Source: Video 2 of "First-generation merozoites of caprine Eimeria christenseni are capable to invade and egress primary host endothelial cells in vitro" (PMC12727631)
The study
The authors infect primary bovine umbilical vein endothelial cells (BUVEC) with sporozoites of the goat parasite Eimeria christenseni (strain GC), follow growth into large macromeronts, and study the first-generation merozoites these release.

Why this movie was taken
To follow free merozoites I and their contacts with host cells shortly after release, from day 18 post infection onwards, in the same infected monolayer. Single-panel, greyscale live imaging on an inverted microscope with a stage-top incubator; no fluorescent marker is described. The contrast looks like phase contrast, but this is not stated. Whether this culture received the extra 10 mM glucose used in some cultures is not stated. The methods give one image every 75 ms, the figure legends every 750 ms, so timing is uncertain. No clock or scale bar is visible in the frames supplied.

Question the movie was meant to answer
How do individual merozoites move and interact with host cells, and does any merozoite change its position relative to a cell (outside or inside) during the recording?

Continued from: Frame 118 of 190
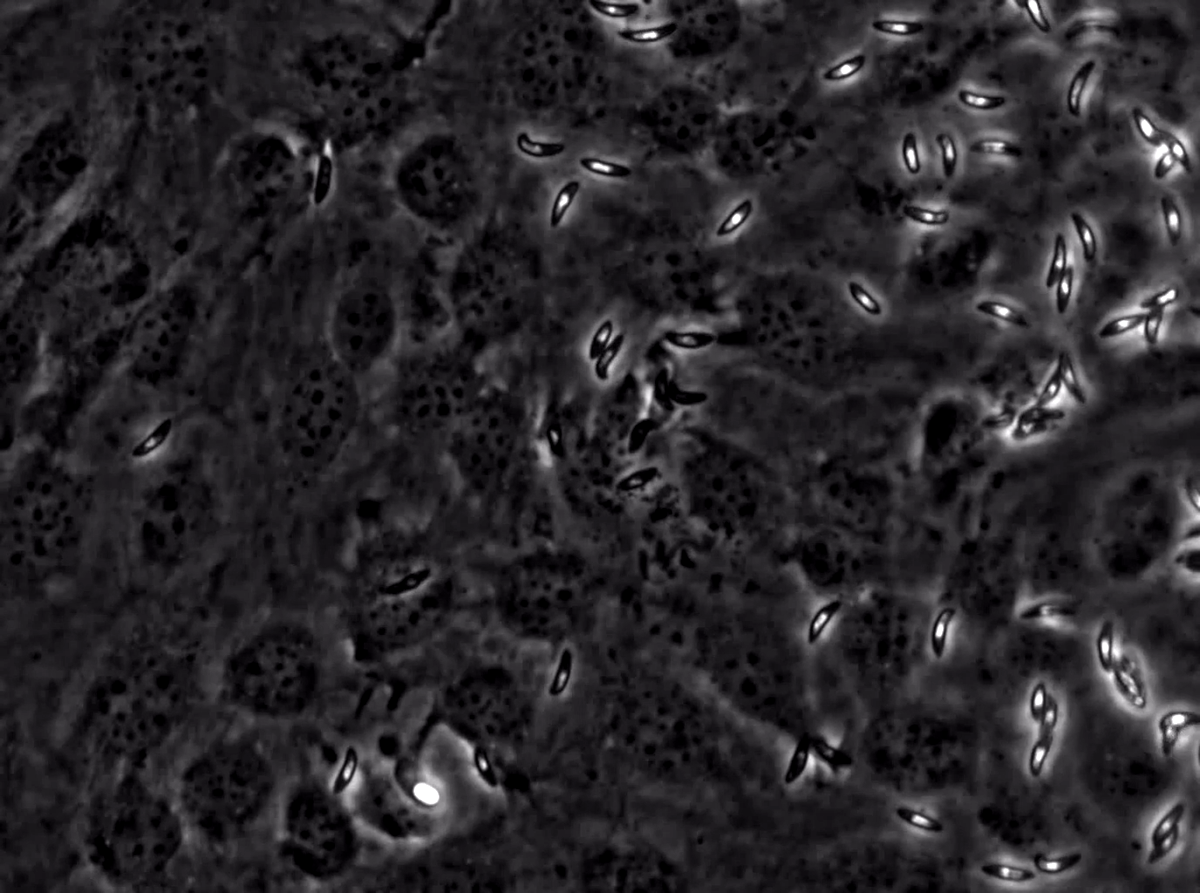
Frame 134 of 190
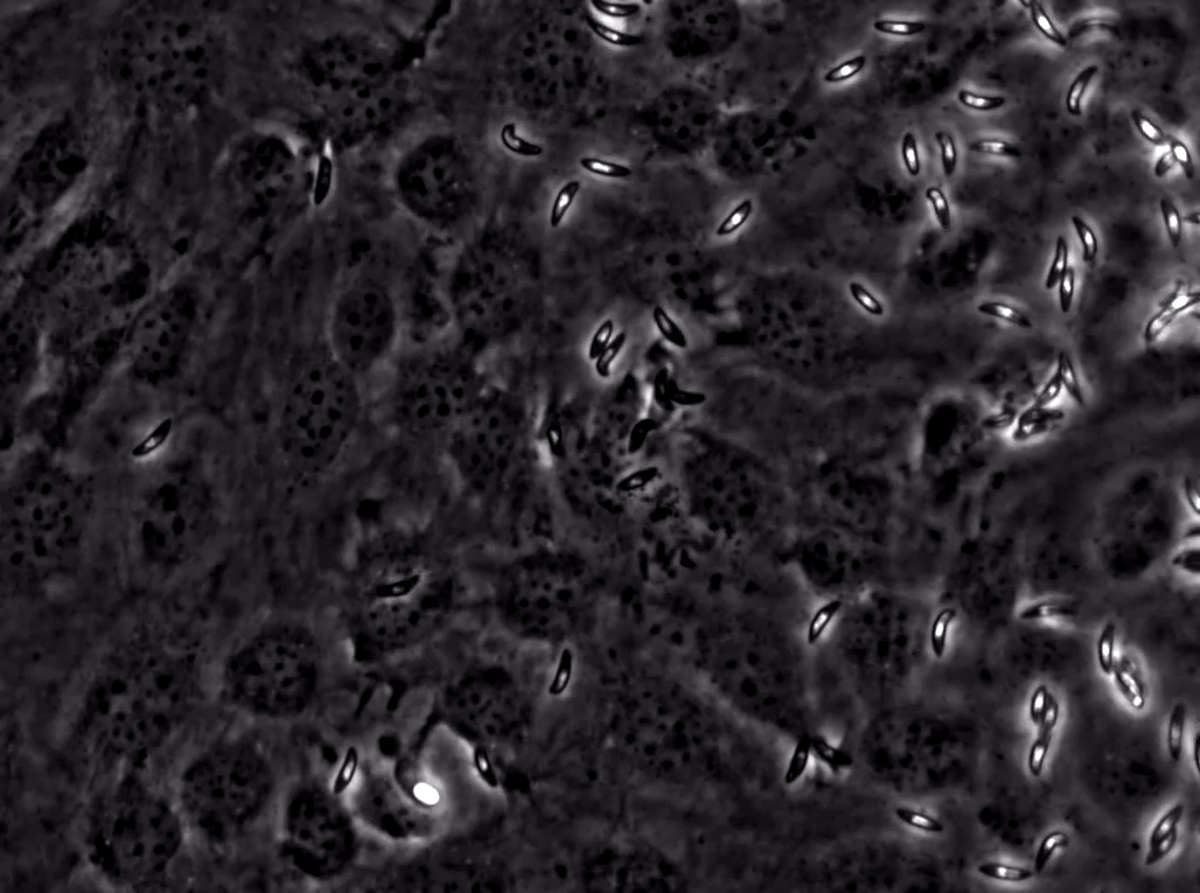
Turning dominates this interval, with several merozoites reorienting on the host surface after little or no travel. One below an upright pair lies crosswise at first, then swings through more than a right angle to point at the end of the pair. Near the lower edge, one of two neighbours hooks briefly and then straightens as it swings away from its partner. Traction gripping mainly at one end could produce such pivots and let a zoite sample new directions without leaving its patch of host membrane.

The haloed merozoite at the upper edge of the central group turns gradually and shifts by about half a body length, so it too is free to move, while the darkest members stay fixed. In the topmost pair, the zoite that had glided in along the border keeps going forward and draws alongside its neighbour, so contacts keep forming.

A dark, weak-haloed zoite over a host nucleus creeps only a fraction of its length. It may be under or inside that cell, but its depth is unresolved. The light streak left by the zoite that slid out of the central group persists, though fainter.

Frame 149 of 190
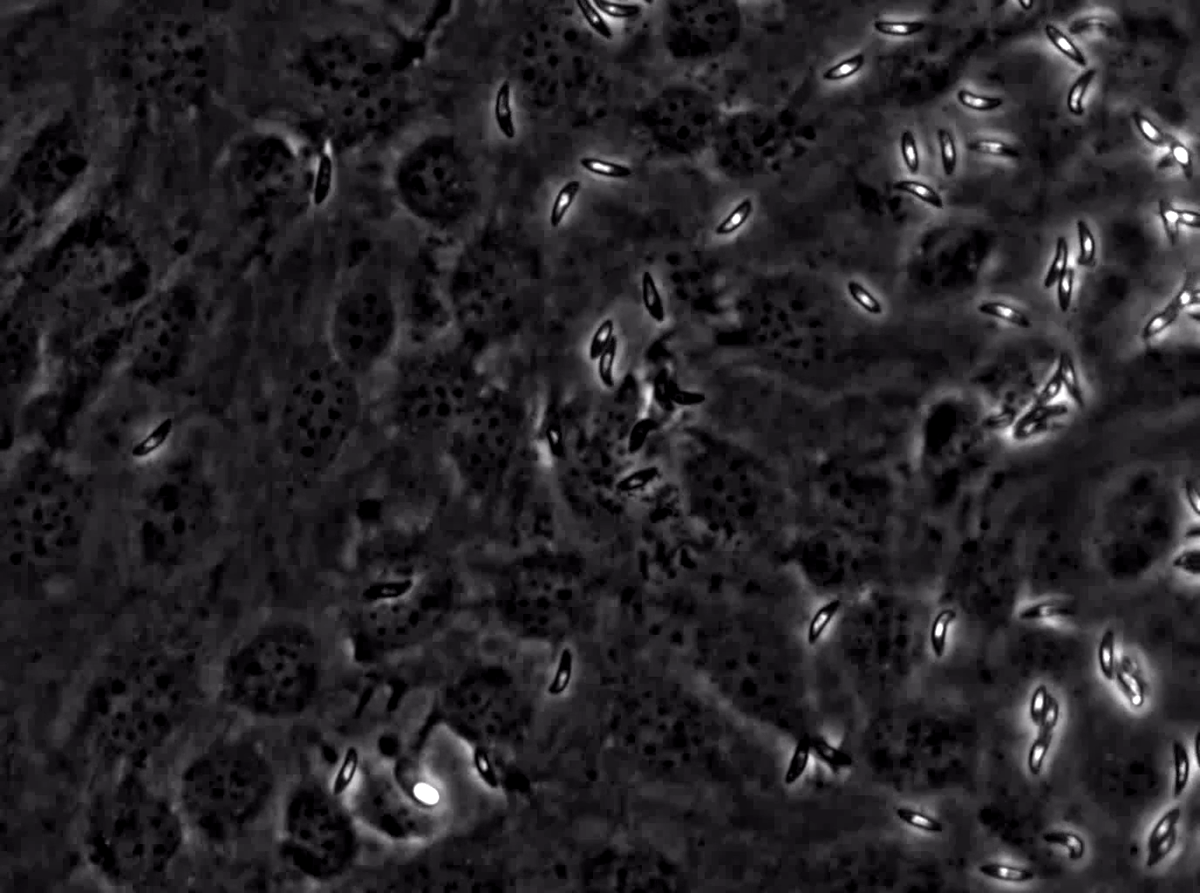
Body bending now appears to steer some merozoites, rather than just accompanying movement. The zoite below the upright pair, which had swung to point at it, first curls its upper end into a tight hook, stays compact, then opens late into a crescent lying nearly crosswise again. Because the body ends up following the direction in which the hooked end bent, the zoite may commit one end to a new heading and then straighten onto it, a refinement of the one-end-traction idea. Tilting of the body could contribute to the shortening.

Another hooked zoite opens early and then glides about half a body length, so bending can precede travel. One near the lower edge hooks only late.

The haloed merozoite above the central group glides steadily about two-thirds of a body length away from it, while the darkest members remain fixed. The weak-haloed zoite over the host nucleus again creeps and turns slightly, so it is alive, but still shows no visible crossing of the host membrane.

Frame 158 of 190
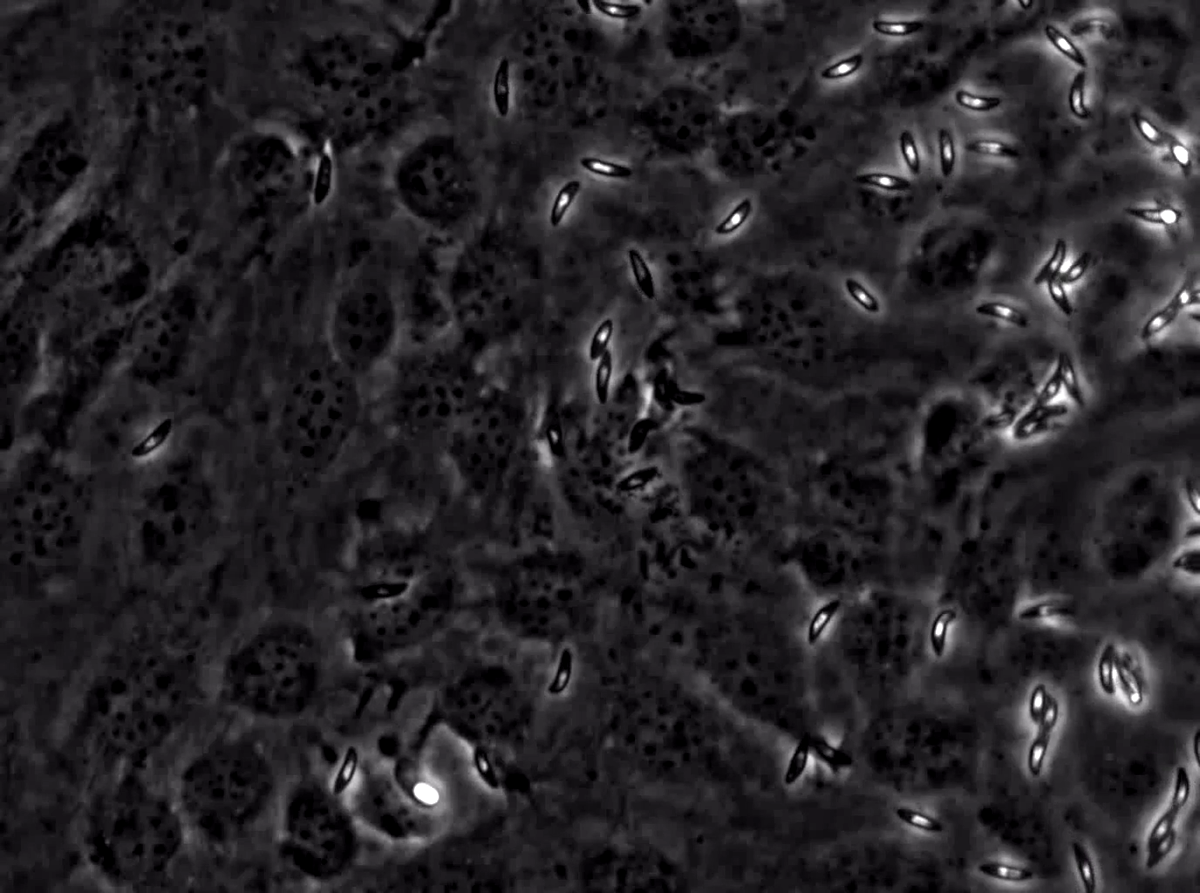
The steering idea gains support: the zoite that hooked and then opened below the upright pair now glides off along its new heading. It finishes turning early, then advances steadily by about two-thirds of a body length, crossing a dark, granular patch that shifts as it passes. Bending can therefore set a course that traction follows. Another hooked zoite near the lower edge also straightens early onto a new heading.

The merozoite that had slid out of the central group now slips rear-first by about a third of a body length, back toward its light streak, without turning around. Its traction can evidently reverse, or something elastic is pulling it back.

Contacts keep forming. The crescent long parked beside the crowded chain slides and turns into the pair next to it, and the pair's lower member tilts as it arrives. Near the field border, another glides end-on to a touching pair, lengthening the chain.

In one crossed pair, a zoite shrinks early to a compact bright spot and stays so, probably standing upright on one end; Toxoplasma can stand on its posterior end (PMC11631758). No constriction suggests entry. The zoite above the central group moves farther away; the darkest members stay fixed.

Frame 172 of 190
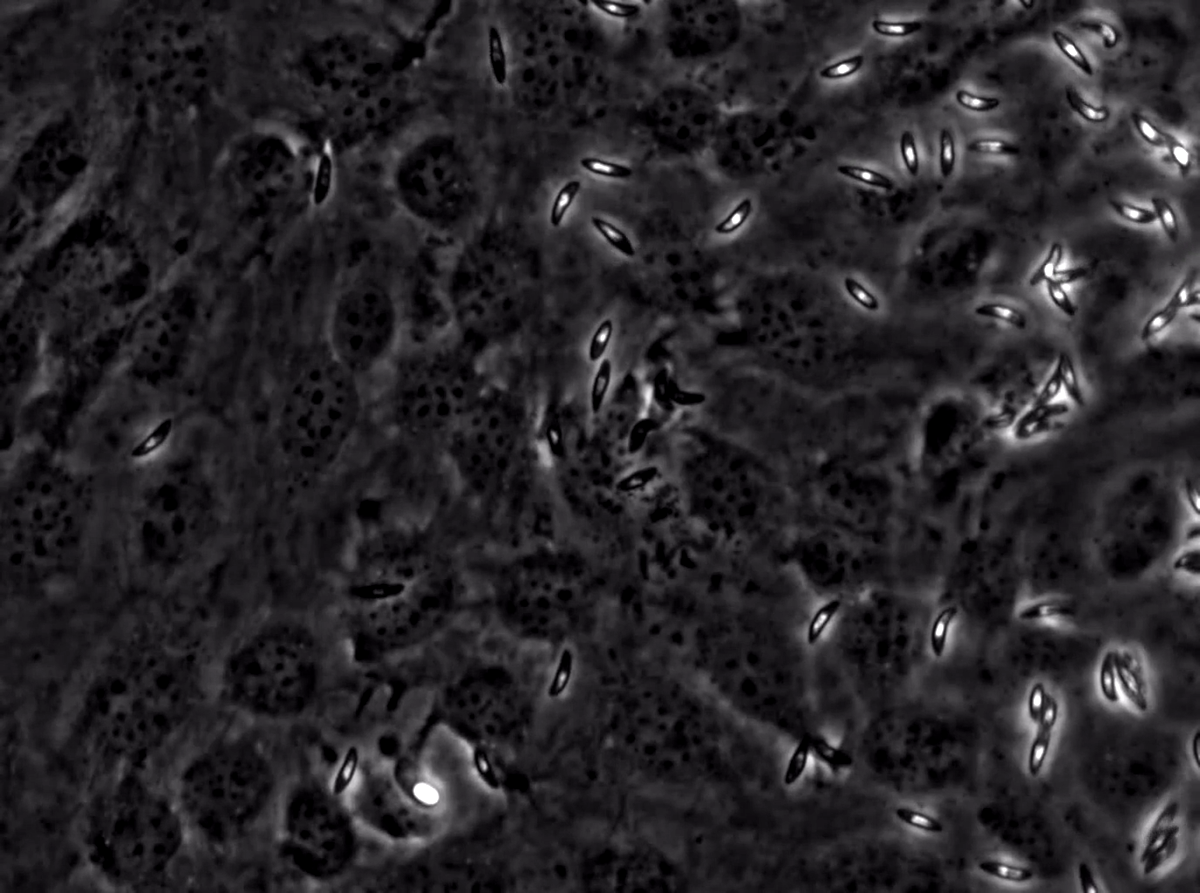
The zoite that had shrunk to a bright spot in the crossed pair lies down again early in the interval, stretching into a full-length crescent touching its partner. Its upright stance was therefore reversible and did not lead to entry, so it looks more like brief one-ended probing or tilted attachment than commitment to invade.

Traction continues in other zoites. The one leaving the central group glides steadily for about another body length while turning, ending beside two haloed zoites and well clear of its starting site. A darker zoite near the upper border advances lengthwise by over half a body length, mostly later, so a weak halo does not mean immobility. The hooked-and-opened zoite below the upright pair moves only a little farther, early, then pauses. The zoite slipping rear-first toward the central group stops with about half its forward travel undone, and dims again.

Contacts keep changing: in the lower chain, the newcomer glides on past the end-to-end position and slides over and alongside its partners. The zoite over the host nucleus creeps slightly and looks darker, perhaps lying deeper, but focus could explain that. No entry or exit is visible, and the darkest members stay fixed.

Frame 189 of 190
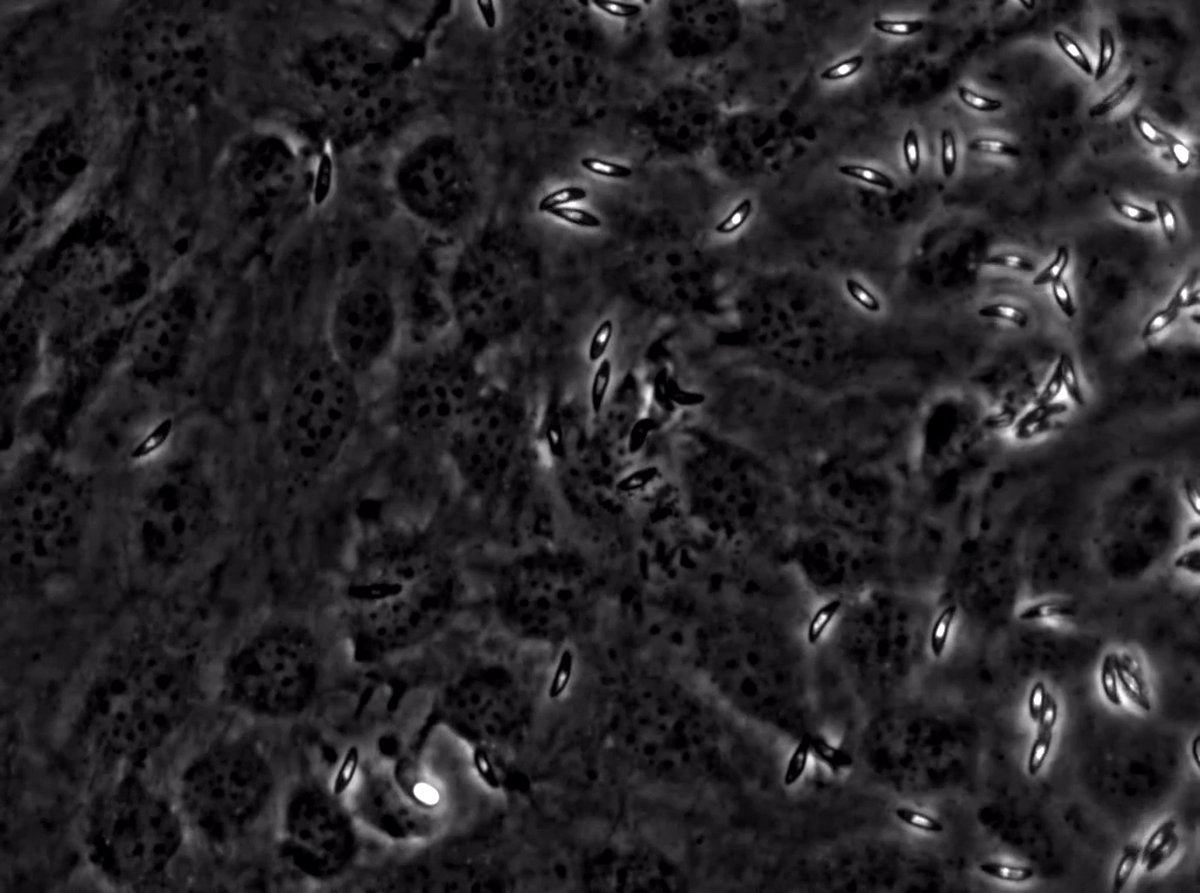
Merozoites keep gliding over one another to the end of the recording, so contact neither traps them nor commits them to entry. In the small cluster beside a host nucleus, the crescent that had joined the pair swings over its partners, then slides out lengthwise by about a body length onto the nucleus's edge. Its partners barely move, so its own traction probably pulls it free. In the lower chain, the newcomer passes right across the pair and emerges at the far end.

The zoite that left the central group glides on until its tip meets a haloed neighbour, which pivots alongside late. The darker zoite near the upper border steadily leaves the field.

A bright, hooked crescent toward the upper corner opens, turns and loses its bright core late, as its outline softens and broad fringes appear. A blurred zoite beside it had looked the same before coming into focus, so lifting out of the focal plane is more likely than entry. The zoite over the host nucleus has almost stopped and remains slim, dark and nearly without halo, the best candidate here for one lying under or within a cell. The darkest central members stay fixed. Intermittent gliding, turning and temporary contact are clear; passage through a host membrane is not proven.

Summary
The merozoites live on a living endothelial carpet as independent, intermittently motile cells. In related parasites, an actin-myosin motor pulls secreted adhesins rearward, and the same machinery drives gliding and invasion. The movement here fits that system, although the motor itself is not visible. Host nuclei stay still throughout, so flow or drift cannot explain the motion.

The recording lasts about 14 s at 75 ms per frame or 142 s at 750 ms. If a zoite is about 10 µm long (a guess), a body length in 15 frames is roughly 9 or 0.9 µm/s; other zoites glide at 1–2 µm/s (PMC3323635), which favours the slower interval. By frame 10 (0.7 or 7 s) a few merozoites glide while most rest. Movers start, pause and turn unsynchronised, joining, crossing and leaving pairs and chains to the end. From frames 41 to 118 (3–9 or 30–88 s) one glides over a host nucleus and darkens; at frames 106–118 another slides out of the central group, and from about frame 124 a third leaves its upper edge. The darkest central merozoites keep their place, apart from one that swings slowly before frame 74.

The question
The movie answers the movement question clearly: merozoites glide, pivot, bend and make brief contacts (frames 10–189). It answers the position question only partly.

The best entry candidate is the merozoite over the host nucleus. It starts haloed between nuclei (frames 1–57), then loses halo and bright core as it slides over the nucleus (74–118) and ends dark and nearly still (189), while a parked neighbour stays bright. Its leading end looks slim at about frames 98–106, but nucleoli blur the outline, so a constriction is not established. The best exit candidate is the merozoite that leaves the side of the central group: a light wedge widens behind it (74–98), it slides out (106–118), brightens, and leaves a light streak that persists, unlike the sites left by surface gliders. It later slips partly back and dims. In the companion recording of the same field, a zoite lying over the very same nucleus bends, slides out, brightens and leaves a light patch; it could be the same individual, but the order of the recordings is not known. Passage beneath rather than into a cell remains possible. Depth imaging with host-membrane labelling is needed.

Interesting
First, the entry candidate slows as it darkens: it travels over a body length between frames 41 and 98, about three-quarters to 149, and less than a third to 189. Crowding by cytoplasm or arrest near the nucleus could cause this. I am moderately sure of the slowing, unsure of the cause. Confocal tracking with membrane and nuclear labels would test it.

Second, at least three merozoites hook, open and then glide along the new heading: below the upright pair (134–158), in the upper trio (118–172) and near the lower edge (142–177). Bending may steer them. I am fairly sure of the sequence, but it cannot show causation. Scoring many hooks with an apical marker, with and without motor inhibition, would test it.

Third, the merozoite that slid out of the central group (106–118) slips rear-first by about half a body length between frames 145 and 168, without turning. This could be back-and-forth "patch" gliding, reported in *Toxoplasma* and *Plasmodium* (PMC11631758), or elastic recoil from a remaining attachment. I am confident of the reversal, unsure of its cause; tracking with a polarity marker and adhesion imaging would test it.

